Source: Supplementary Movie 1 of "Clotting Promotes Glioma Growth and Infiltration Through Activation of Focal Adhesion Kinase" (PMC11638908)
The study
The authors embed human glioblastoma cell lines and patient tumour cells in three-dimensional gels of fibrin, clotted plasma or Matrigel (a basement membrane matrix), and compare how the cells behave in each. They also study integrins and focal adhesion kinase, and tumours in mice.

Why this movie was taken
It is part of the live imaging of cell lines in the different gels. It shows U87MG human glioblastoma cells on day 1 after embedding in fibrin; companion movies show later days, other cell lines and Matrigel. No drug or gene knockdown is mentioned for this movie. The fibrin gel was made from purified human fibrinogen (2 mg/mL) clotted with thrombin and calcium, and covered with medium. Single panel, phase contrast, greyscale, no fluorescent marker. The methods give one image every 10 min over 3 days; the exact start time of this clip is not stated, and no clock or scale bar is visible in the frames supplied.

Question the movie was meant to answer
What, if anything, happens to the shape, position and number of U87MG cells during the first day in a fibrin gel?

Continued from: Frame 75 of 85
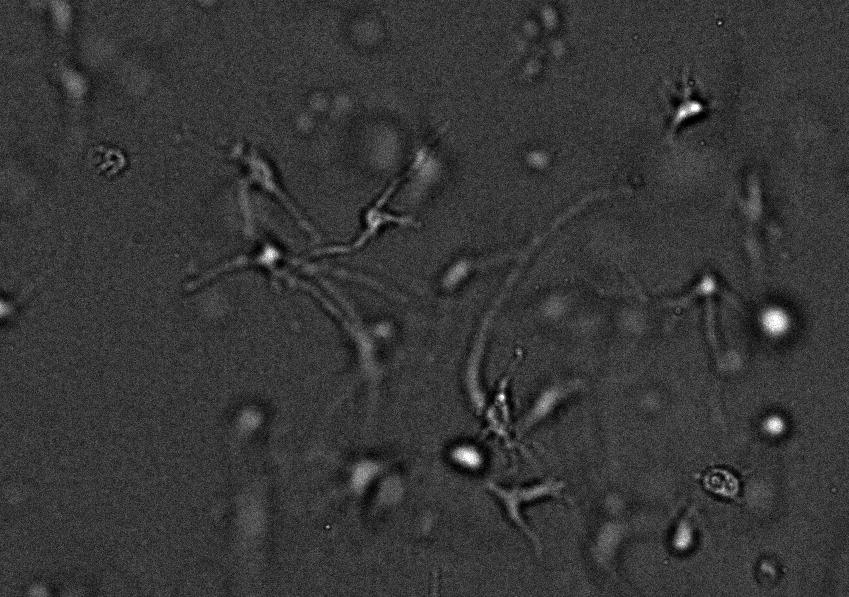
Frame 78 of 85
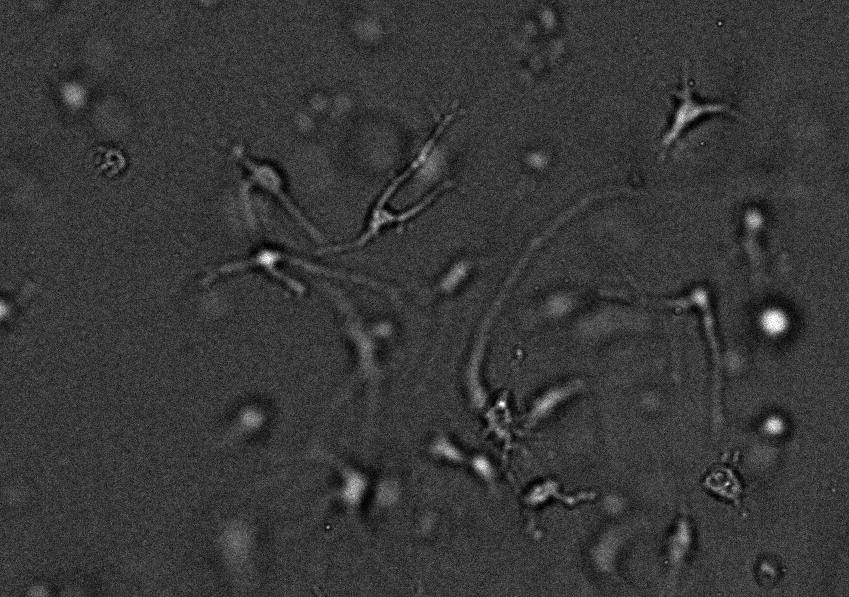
The bright, round U87MG cell beside the lowest cell divides, the clearest division so far, so these cells can proliferate in fibrin as well as migrate. It stays compact and slightly oval for one more frame, then appears in a single step as two equal, bright spheres lined up along that long axis. By the next frame both have dimmed and tapered, still apparently joined by a narrow link, perhaps the intercellular bridge. The tail withdrawal I noted was therefore probably mitotic rounding: the cell loosens its integrin contacts, stiffens its cortex and is cleaved by an actomyosin ring, and the daughters quickly re-engage the gel. Chromosomes are not visible. In other tumour cells in collagen, the long axis before cleavage also predicts the division axis (PMC4872764).

Elsewhere the contraction cycle continues. The upper-right star re-spreads into three arms without dividing, while the lowest cell gathers into a knobbly body as its arms collapse. The lower cell of the upper-left pair abruptly shortens one long arm to a blunt stub, probably through anchor release. The beaded cell's upper process, regrown toward the knob it had left behind, fades from view while the knob stays put.

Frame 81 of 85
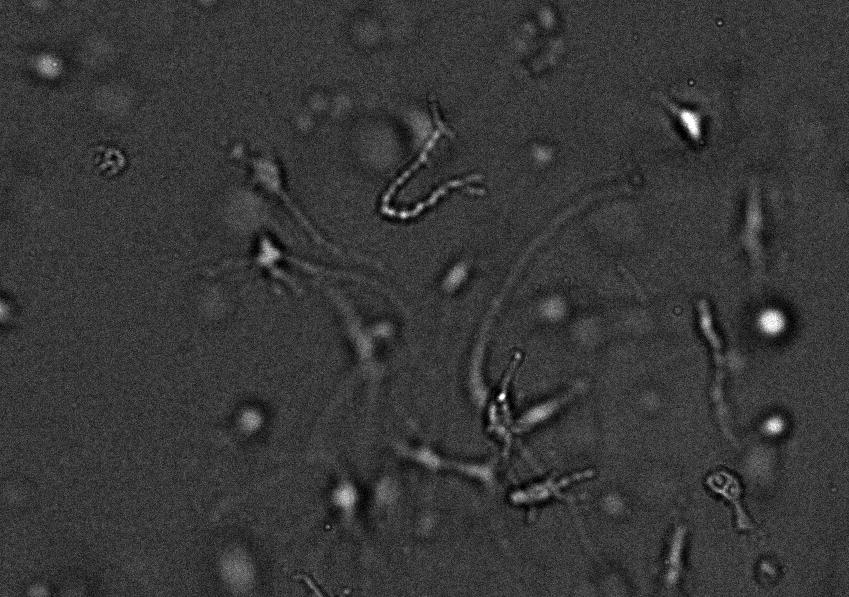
The two U87MG daughters are spreading within three frames of cleavage, so mitosis interrupts their engagement with fibrin only briefly. They flatten, move slightly apart and lengthen along the division axis; the outer end of the left daughter forks. The link between them persists, as an intercellular bridge or touching processes, so final separation is unproven.

Rear release continues elsewhere. The bent cell beside the upper-left pair loses most of its arm toward that pair in one step, then becomes a beaded V while its right arm extends and forks. The beads probably form as actomyosin tension drops and surplus membrane bunches. The rod-derived cell at right holds its leftward arm until the last step, then loses it and straightens along its lower arm. The upper-right star contracts again, undivided.

The beaded cell's upper process is visible again within one frame and reaches the same small knob, so it had probably thinned around an attached tip or quickly retraced its old path. The lower-right granular cell tries two processes and keeps the lower one.

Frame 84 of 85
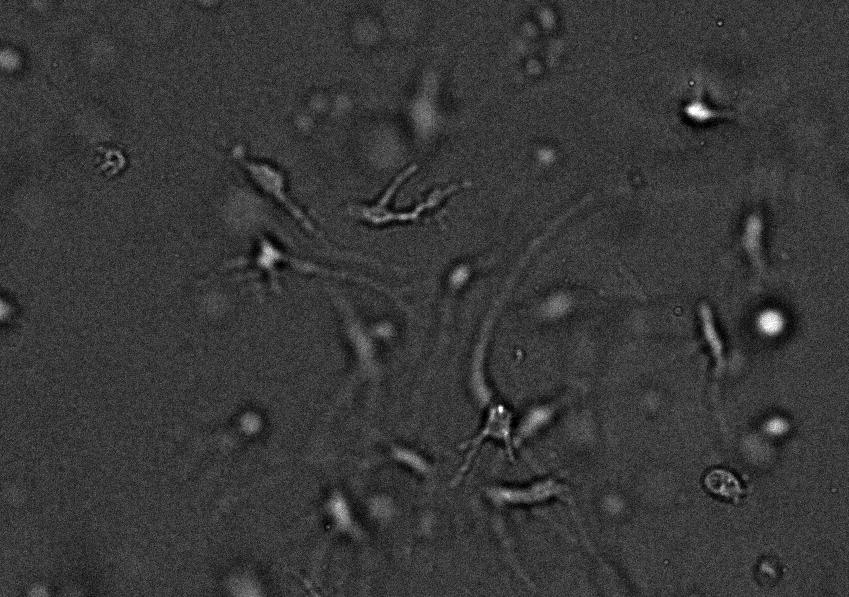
The U87MG daughters now lose the link between them. It lasts one more frame, then two separate spindles lie end to end, which fits abscission or release of touching processes. By the last frame the left daughter stands alone, while the right one's position is taken up by the re-lengthened lowest cell, so the two probably overlap rather than fuse.

The beaded cell beside the curved spindle withdraws its upper process within one step, then gathers its body and extends two lower legs. The knob that the process had reached stays exactly where the cell first left it near frame 65, so it is probably a membrane fragment held to the gel by old integrin contacts, which the cell touched again and has now released. The new legs confirm that the cell is alive and remodelling.

The bent V shortens both ends, then re-spreads with a new protrusion at its bend. The lower-right granular cell lengthens its process before abruptly losing it. A compact central cell now extends fine processes, so recruitment continues.

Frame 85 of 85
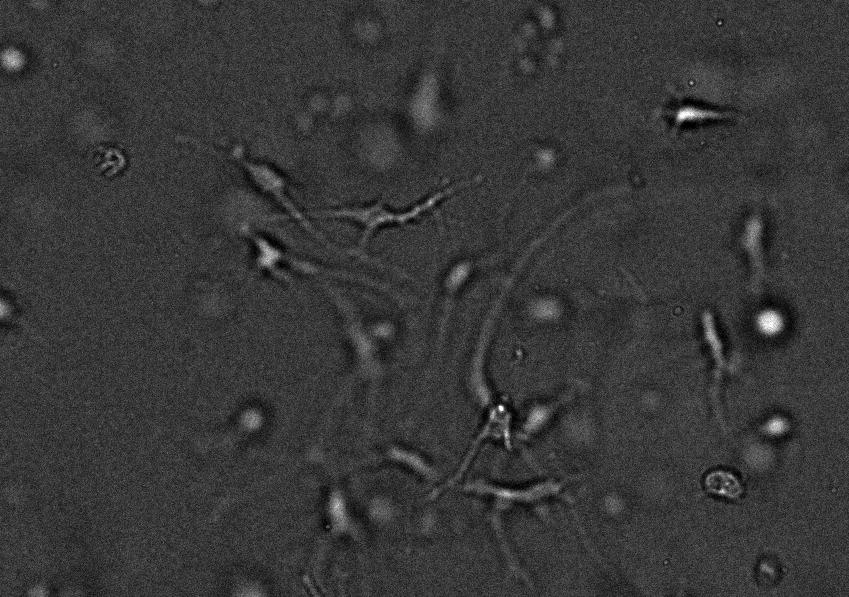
The U87MG cells end the clip still remodelling, with no settled shape. The bent V stretches both ends in one step, reaching again toward the upper-left pair and keeping a branch at its bend, so its beaded contraction was another reversible phase. The lower cell of that pair loses its leftward arms and keeps those on the right, while the upper cell sends a thin process outward. The beaded cell lengthens its left leg toward the lowest cell, and the upper-right star draws out into a tapered spindle. Probably actin keeps testing new integrin contacts while actomyosin strips the weaker ones.

Over the movie, many cells go from round to elongated and branched. Most bodies shift modestly despite much arm turnover, but several travel: the lower-left cell left the field after about five body diameters, and the round cell right of centre slid about three along its own process. One division is convincing, so number changes little. Some round cells and the granular upper-left body never respond, and without a comparison gel this movie alone cannot show that fibrin is the cause.

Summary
U87MG cells enter fibrin as mostly rounded single cells (frame 1). Over the clip, many put out thin processes, probably actin-driven and integrin-anchored, and then move their bodies along those that hold. Fans of probes become a few long arms by frame 8, and bodies follow them by frames 19–35. The recording almost certainly paused between frames 7 and 8, because the companion day-1 films jump there too. At the stated 10-minute interval, frame 35 is therefore at least 5.7 h after frame 1 and frame 85 at least 14 h.

Clearly from about frame 37, cells cycle: arms lengthen, some vanish within one frame, the body contracts or turns knobbly, and it re-spreads on new axes. Actomyosin tension breaking weaker adhesions would explain this, though neither fibres nor forces are visible. One bright, round cell divides at frames 76–77, and its daughters spread and lose their link by frame 83. Some round cells never respond visibly.

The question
The movie answers partly. Shape is clearest: compact cells in frame 1 become spindles and branched stars by frames 35 and 61, and remain changeable at frame 85. Position changes are real and uneven. Most bodies advance and pivot little compared with their arms, but the lower-left cell travels about five body diameters and leaves the field (frames 8–39), and the round cell right of centre slides about three along its own process (frames 46–66). Overlap and movement between focal planes prevent reliable tracking of many others. Number barely changes: one division is convincing (frames 76–78), another at far upper left is only plausible (frames 53–75), and cells entering or leaving make counts unsafe. This movie alone cannot show that fibrin causes these responses. In the one companion Matrigel field, most cells are still compact at frame 30 and several extend processes by frames 50–84, so fibrin may hasten spreading rather than be required for it; one field each cannot settle this.

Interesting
1. Established arms often disappear within one frame (frames 37, 49, 51, 81), and the cell then bunches into knobs. Many arms grow over several frames, but some also appear in one (frames 46, 71, 85), so growth and loss may differ less than they seem. Adhesions may fail under tension; I am confident of the abrupt losses, less of the cause. Faster imaging of labelled fibrin and paxillin, with and without blebbistatin, would test it.

2. The dividing cell withdraws its tail before rounding, and its daughters spread along the division axis within about 40 minutes of cleavage. On flat surfaces, daughters respread along retraction fibres into the mother's footprint (PMC7614879). In gels, fibroblasts in fibrin are reported to keep long protrusions attached while dividing, whereas most dividing HT1080 and MDA-MB-231 cells in collagen withdraw them (PMC4872764). Earlier anchors or fibre alignment may guide re-spreading here, but confidence is low from one division. Labelled chromatin, membrane and fibrin, followed through many divisions, would show whether daughters reuse the mother's tracks.

3. Neighbours respond very differently: some extend by frame 8, others much later, and some never. Granular, beaded cells that looked dying often recovered; one moved about a body length and left a knob fixed in the gel (frames 65–85). Cell-cycle stage, integrin level or local fibrin could set the delay. The variation is clear, its cause unknown. Three-dimensional imaging with viability and cell-cycle reporters, followed by integrin staining of the same cells, would separate these.

